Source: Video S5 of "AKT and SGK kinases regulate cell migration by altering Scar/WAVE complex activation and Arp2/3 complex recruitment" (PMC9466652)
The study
The authors use Dictyostelium cells lacking the kinase PKB/AKT (gene pkbA), the SGK-family kinase PkgB (gene pkgB), or both, and test what these kinases do in cell migration, protrusion formation and the actin machinery. Cells crawl under agarose in a folate gradient, folate being a chemoattractant.

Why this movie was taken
To compare two actin-regulating complexes in living migrating cells. Four panels are stacked top to bottom and labelled Ax2 (parental wild type), pkbA-, pkgB- and pkbA-/pkgB- (double knockout). Green is HSPC300-eGFP, marking the Scar/WAVE complex; red is mRFPmars2-ArpC4, marking the Arp2/3 complex. AiryScan confocal microscopy, one frame every 3 s; the printed clock runs from 00:00 to 01:12 (min:s), 25 frames. Scale bar 10 µm. The direction of the folate source is not marked in the frames.

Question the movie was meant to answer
Where and when do the Scar/WAVE and Arp2/3 complexes localise in migrating cells of each genotype, and how do the strains compare?

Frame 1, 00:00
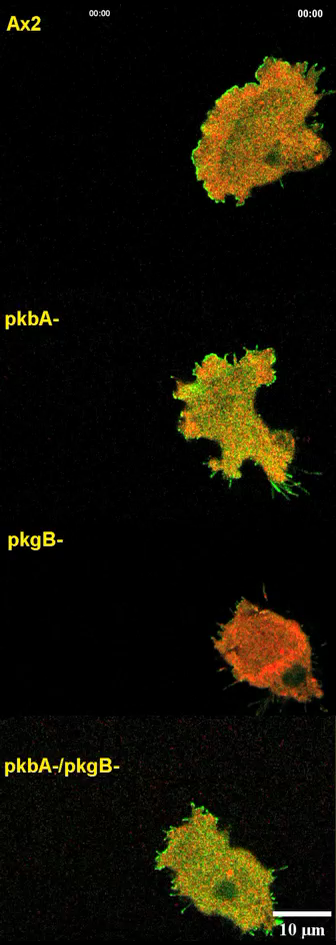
Each Dictyostelium cell crawls by pushing its membrane forward with branched actin. At the membrane, active Rac normally switches on the Scar/WAVE complex, which activates Arp2/3 to nucleate new branches on existing filaments. HSPC300 therefore reports where branching is being instructed, and ArpC4 where the nucleator accumulates; neither shows actin itself. PKB and PkgB are activated downstream of chemoattractant receptors, through Ras and TORC2 and, for PKB, PIP3. The experiment asks whether losing them changes where, how broadly and how long this machinery is recruited.

The Ax2 cell already looks polarised: HSPC300 forms a thin, nearly continuous line along one broad, scalloped margin, probably its leading edge, and ArpC4 forms a band a few micrometres wide just inside it, about 1.2 times the cell interior and absent from the opposite side. The two reporters thus lie in the expected order, activator at the membrane and nucleator behind it. The pkbA- cell divides its HSPC300 among several competing lobes and carries long, HSPC300-positive spikes at one end, either filopodia or retraction fibres. The pkgB- cell is smaller, with short spikes and an internal ArpC4 band; its few HSPC300 segments look faint partly because its whole cell carries only about half as much HSPC300 signal as pkbA- or the double mutant. The double mutant is also compact, with HSPC300 in short patches and spikes rather than a broad front. With one cell per strain, differences in overall marker balance may simply reflect expression level, and a single frame cannot establish direction of movement.

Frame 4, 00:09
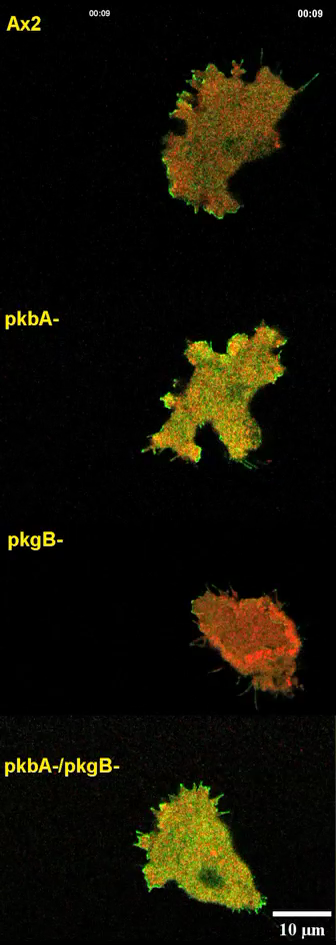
All four cells advance broadly the same way, so the margins rich in HSPC300 are confirmed as fronts: Scar/WAVE sits where membrane is being pushed out, and the opposite side is pulled in. Ax2 moves its front about 5 µm in 9 s, but the nearly continuous HSPC300 line breaks into patches on separate lobes with notches between them, probably as local Scar/WAVE activity switches off and on along one front. The whole cell also dims by about 30% in both reporters, so its fainter edge is not by itself a loss of Scar/WAVE; the notches are.

The pkbA- cell instead runs several fronts at once. A side lobe pushes out behind a smooth HSPC300 arc; as it enlarges, the arc fragments and ArpC4 fills the lobe, which then forks. Its spiked end retracts while the spikes trail behind, favouring retraction fibres.

The pkgB- cell advances behind short HSPC300 lines that are faint, though about 1.3 times its own dim cytoplasm, and its ArpC4 band stays toward the rear, away from protruding membrane. The double mutant keeps pace with the other mutants, its front gaining about 4 µm behind short HSPC300 patches and spikes as its rear narrows.

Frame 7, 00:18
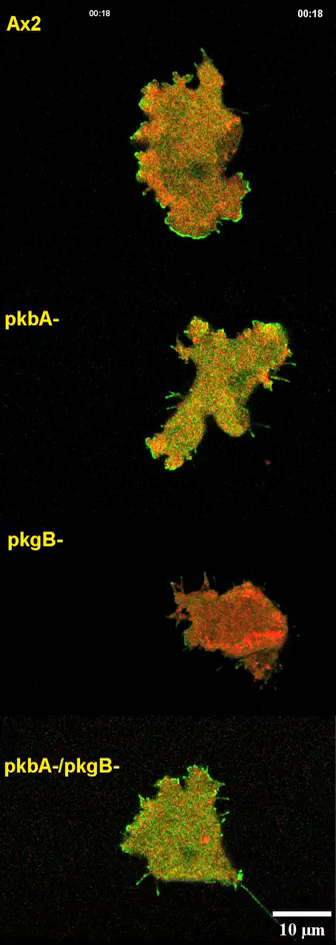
Ax2 builds broad fronts and then splits them. Beside its main advancing margin, HSPC300 patches join into a smooth arc as a lobe widens by several micrometres, then separate around a notch. The main margin also becomes nearly continuous before breaking into lobes. This fits neighbouring Scar/WAVE patches merging while active, then failing locally, perhaps through Rac feedback. ArpC4 is richest just behind parts of this margin, consistent with branched actin left inward of the Scar/WAVE line.

The pkbA- cell still pulls against itself: lobes at opposite ends stay HSPC300-positive while its waist thins, and a smooth, HSPC300-poor lobe shrinks, leaving fibres.

The pkgB- front becomes narrow, branched and spiky; HSPC300 marks it only as short lines and dots on lobe tips, never as a broad arc. Its ArpC4 band persists at the rear, so that pool is not visibly driving protrusion.

The double mutant's front advances about 3 µm with short HSPC300 patches. Its rear retracts further, by about 5 µm, drawing out a long fibre, yet HSPC300 remains at the tail tip, so Scar/WAVE is not confined to the front.

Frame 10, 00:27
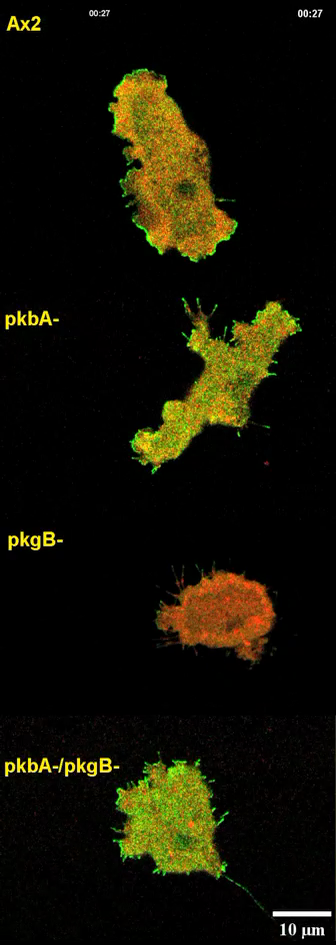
Ax2 keeps remaking its front by turning Scar/WAVE patches over within seconds. Neighbouring lobes merge behind a smooth HSPC300 arc by 00:24, with ArpC4 rich just inside parts of it; by 00:27 the arc has broken up around notches and that ArpC4 has thinned. A side lobe opposite the front loses its broad HSPC300 edge and collapses to a single fibre, so Ax2 withdraws a competitor. Its two ends still spread apart, however, so a single pole has not won.

The pkbA- cell resolves its competition less completely. Both end lobes keep HSPC300 and stretch the body, while a third thins to a stalk bearing HSPC300-positive spikes, probably a failing pseudopod.

The pkgB- cell creeps about 2 µm and rounds up. Its front HSPC300 lines fade almost to the level of its cytoplasm, and its rear ArpC4 band disperses into spots and a diffuse rim, so that structure was transient rather than persistent.

The double mutant moves as a whole: front and rear both shift by roughly 3 µm. Its front gains ground mainly as a small side lobe pushes out, while short HSPC300 patches and spikes remain scattered around the cell, including at the tail.

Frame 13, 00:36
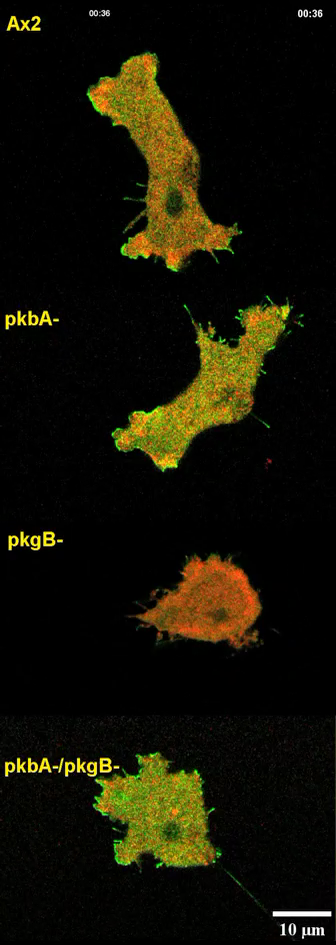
Ax2 now shuts Scar/WAVE down along the middle of its front. Between the ends, the HSPC300-edged lobes collapse to thin fibres by 00:33, and the flank becomes smooth and concave. One end advances about 4 µm and forks behind renewed HSPC300 patches. The opposite end splits from a broad margin into separate lobes, where ArpC4 stays rich after much of the HSPC300 line has gone. That suggests Arp2/3-containing networks outlast their activator. Membrane tension or limited Scar/WAVE probably favours the ends.

The pkbA- cell absorbs most of its failing side stalk, leaving fibres, and forms a new HSPC300- and ArpC4-rich lobe at its advancing end. Its opposite end persists.

The pkgB- cell draws its front to a narrow point with little HSPC300. An ArpC4 crescent returns at the rear by 00:30, then becomes diffuse, so this pool fluctuates.

The double mutant keeps protruding at a steady pace, about 4 µm through separate HSPC300-edged lobes, so it holds a direction without ever forming one continuous Scar/WAVE front.

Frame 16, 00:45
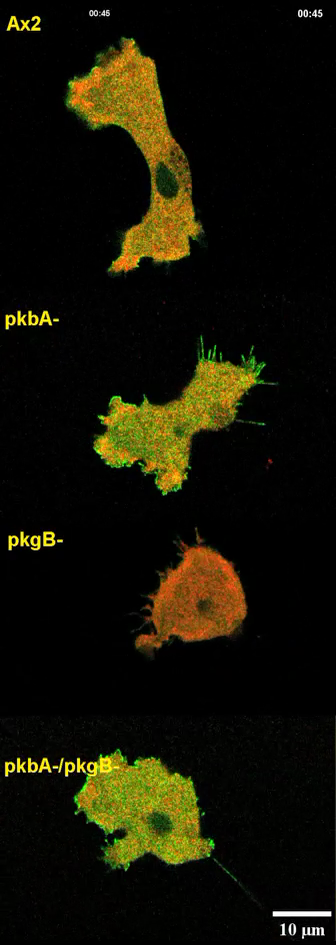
Ax2 keeps both ends alive but begins to favour one. At that end, HSPC300 lines a widening margin until 00:42 with ArpC4 rich just inside; both ends look blurred at 00:45 as membrane leaves the focal plane, so the fainter HSPC300 there cannot be read as Scar/WAVE switching off. The opposite end loses its HSPC300-edged lobes one after another and narrows, leaving an ArpC4-rich tip, while the body between thins to a waist.

The pkbA- cell now settles its tug-of-war. The end that had persisted retracts about 9 µm, fastest after 00:42, while the front gains 3–4 µm through HSPC300-edged, ArpC4-rich lobes. Myosin II contraction and weakened adhesion probably drive this. A flank fibre's tip stays nearly fixed as the body shifts, supporting retraction fibres.

The pkgB- cell withdraws its pointed front and starts a small lobe nearby, with little HSPC300; its rear advances, leaving a compact body with faint cortical ArpC4.

The double mutant merges lobes into a broad, rounded front edged by broken HSPC300, so losing both kinases does not prevent front formation. Its tail remains tethered and HSPC300-positive.

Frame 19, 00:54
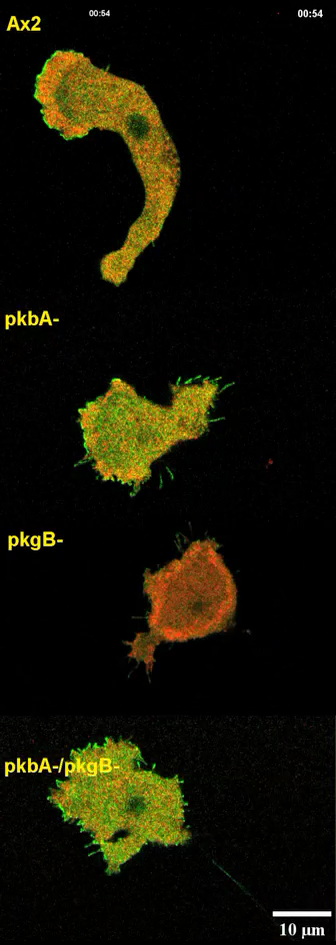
Ax2 resolves its two-pole contest. One end rebuilds a nearly continuous HSPC300 arc with an ArpC4-rich band just inside, about 1.3 times the cell interior, and advances about 5 µm; the other loses its HSPC300-edged lobes and narrows to a smooth tail with a rounded tip. The probable nucleus moves about 10 µm toward the winner, suggesting contraction-driven cytoplasmic flow.

The pkbA- cell consolidates too: its side lobe is absorbed, leaving HSPC300-positive fibres, and lobes merge into a broad front as the rear keeps retracting.

The pkgB- cell strengthens ArpC4 in a band all round its body cortex, about 1.2 times the interior at front and rear alike, with little HSPC300. Its small spiky lobe lacks the band, so ArpC4 enrichment again does not mark protrusion.

The double mutant's rounded front breaks into spiky HSPC300 patches as it advances about 4 µm. Its tail fibre lengthens as the body pulls away and stays fixed to the substrate; the stretch next to the body fades by 00:54, either because it has lifted out of the focal plane or because it is thinning.

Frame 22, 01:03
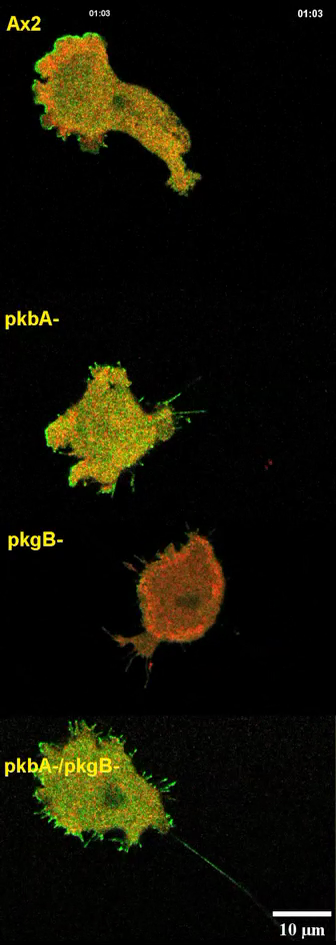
Ax2 now cashes in its won polarity: the losing end recoils about 19 µm, slowly until 00:57 and then at roughly 3 µm/s. This acceleration suggests adhesions giving way under myosin II tension. The tip becomes lumpy as it recoils, probably membrane crumpling faster than it can be taken up, though small blebs would look similar. Meanwhile the front gains at most about 3 µm, along one side only, and its HSPC300 arc and inner ArpC4 band break together into separate lobes, so rear recoil does not push the front out equally.

The pkbA- cell advances 5–6 µm: its lobes briefly join behind a smooth HSPC300 arc at 01:00, then split around deep notches, an Ax2-like cycle. Its rear shortens, leaving HSPC300-positive fibres.

The pkgB- body creeps about 2 µm. Short HSPC300 patches reappear along its forward margin by 01:00, faint in absolute terms but clearly above its own cytoplasm, while the cortical ArpC4 band stays patchy and slightly stronger at the rear. So this cell can still recruit Scar/WAVE to a front, yet little protrusion follows.

The double mutant advances about 4 µm, absorbs a lower lobe and keeps HSPC300 spikes all round. Its tail fibre runs unbroken from body to substrate and lengthens as the cell moves off.

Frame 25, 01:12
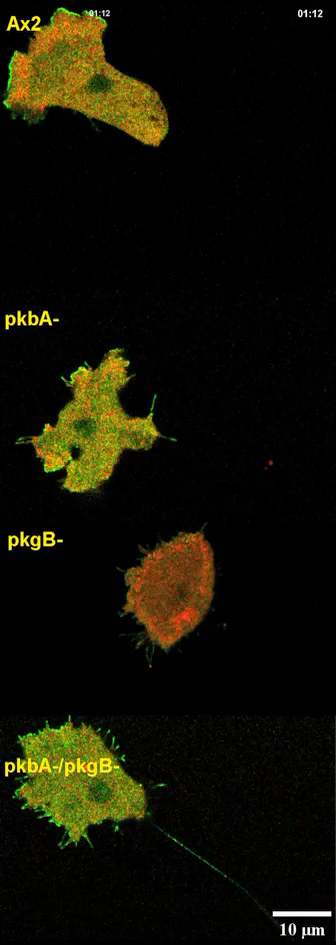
Ax2 completes its repolarisation. The lumpy tail is absorbed into a smooth, rounded rear that moves forward by roughly 9 µm, while the front gains about 5 µm. By 01:06 a nearly continuous HSPC300 arc re-forms with a thick ArpC4 band inside; by 01:12 the middle falls behind, leaving two HSPC300-edged lobes, so the merge-and-split cycle continues within a single dominant front.

The pkbA- cell fails to keep such a front. HSPC300-edged lobes bridge its flank by 01:09, but the edge turns smooth and concave within 3 s. One lobe extends about 3 µm then partly withdraws, leaving HSPC300-positive fibres, and curls with its neighbour around a nearly enclosed gap.

The pkgB- cell absorbs its spiky lobe into a compact oval. HSPC300 now lines much of its forward margin in short patches, about 1.4 times its dim cytoplasm, with small new lobes there, while the brightest ArpC4 gathers separately at the rear cortex. Scar/WAVE and the main Arp2/3 pool thus sit at opposite ends of the cell.

The double mutant translocates 3–4 µm, its spikes still short and scattered, as the tail fibre pays out behind, still attached. With one cell each, strain differences remain suggestive.

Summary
Dictyostelium crawls by recruiting Scar/WAVE (HSPC300) to membrane that then protrudes, with Arp2/3 (ArpC4) accumulating just inside and the rear retracting. All four cells moved broadly the same way, with net body displacements of about 32 µm (Ax2), 29 µm (double mutant), 25 µm (pkbA-) and 20 µm (pkgB-) in 72 s. Ax2 repeatedly joined HSPC300 patches into broad arcs, then split them within seconds. By 00:36 it was stretched between two ends. One end rebuilt its arc and ArpC4 band by 00:54, and the other recoiled at 00:57–01:03, leaving one dominant front by 01:12. The pkbA- cell ran competing HSPC300-edged lobes, withdrew one end after 00:42 and formed a broad front by 00:54, but fragmented again by 01:12. The pkgB- cell moved least and its front slowed to under 2 µm per 9 s; it made small spiky protrusions, lost its short HSPC300 lines around 00:27–00:45 and regained them from about 01:00, and shifted ArpC4 between rear and cortical bands. The double mutant kept short HSPC300 patches and spikes around much of its edge yet advanced steadily, 3–4 µm per 9 s, while paying out a tethered tail fibre. Myosin II contraction probably powers the retractions, but it was not imaged.

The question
The movie answers partly. Where and when is fairly clear in Ax2: HSPC300 lines expanding margins, with ArpC4 as a broader band inside from the start (00:00, 00:18, 00:54), and both break up as lobes split. Edge HSPC300 averaged 1.4 times cytoplasm where the Ax2 edge was about to advance and 1.0 where it was about to retreat. About a quarter of the Ax2 edge carried strong HSPC300 (above 1.4 times its own cytoplasm), against 6–10% in each mutant, so the mutants share a less extensive Scar/WAVE line. The pkbA- cell shows the same pairing on several shorter-lived lobes (00:18, 00:36, 01:12). In pkgB-, HSPC300 looks faint largely because the cell holds about half as much reporter; relative to cytoplasm its fronts are marked early and late (00:00–00:18, 01:00–01:12), but ArpC4 does not form a matching front band. In the double mutant, HSPC300 is patchy and spiky with little ArpC4 edge enrichment. Thus neither kinase is strictly required to recruit Scar/WAVE or to move. The strain comparison is weak: each has one cell, expression differs, and no patch lifetimes were measured; in other work, wild-type HSPC300 patches under agarose last about 9 s (PMC7425996).

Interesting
1. The pkgB- cell gathers ArpC4 at its rear (00:18, 01:12) or all round its cortex (00:54) with little HSPC300 there. In a companion F-actin movie of these strains, a pkgB- cell is packed with F-actin in its rear body, at least 1.5–3 times the front half, whereas Ax2 is brightest in front, so the rear Arp2/3 is probably active. WASP, which normally serves endocytosis toward the rear (PMC6926487), might recruit it. I am confident of the location but not the cause. Imaging WASP and F-actin together, inhibiting Arp2/3 and re-expressing PkgB would test this.

2. HSPC300 marks retraction fibres in pkbA- (00:54) and the double mutant's long tail fibre (00:18–01:12). Relative to ArpC4, HSPC300 is about twofold richer in these fibres than in the cell body, more than the roughly 1.4-fold seen at a similarly dim, smooth Ax2 rear edge, so cytosol filling a thin fibre is a less likely explanation. Scar/WAVE may stay trapped on withdrawn membrane. Confidence is moderate, since dim signals are easily distorted. Free GFP, a membrane dye and another Scar/WAVE subunit would separate these.

3. The Ax2 tail recoils about 19 µm, reaching roughly 3 µm/s, while its front gains at most about 3 µm (00:54–01:03). This suggests sudden adhesion failure under tension, with slack membrane crumpling rather than pressure driving the front. The recoil is certain; the mechanism is a guess. Myosin II imaging, blebbistatin, adhesion imaging and laser cutting of the tail would test it.

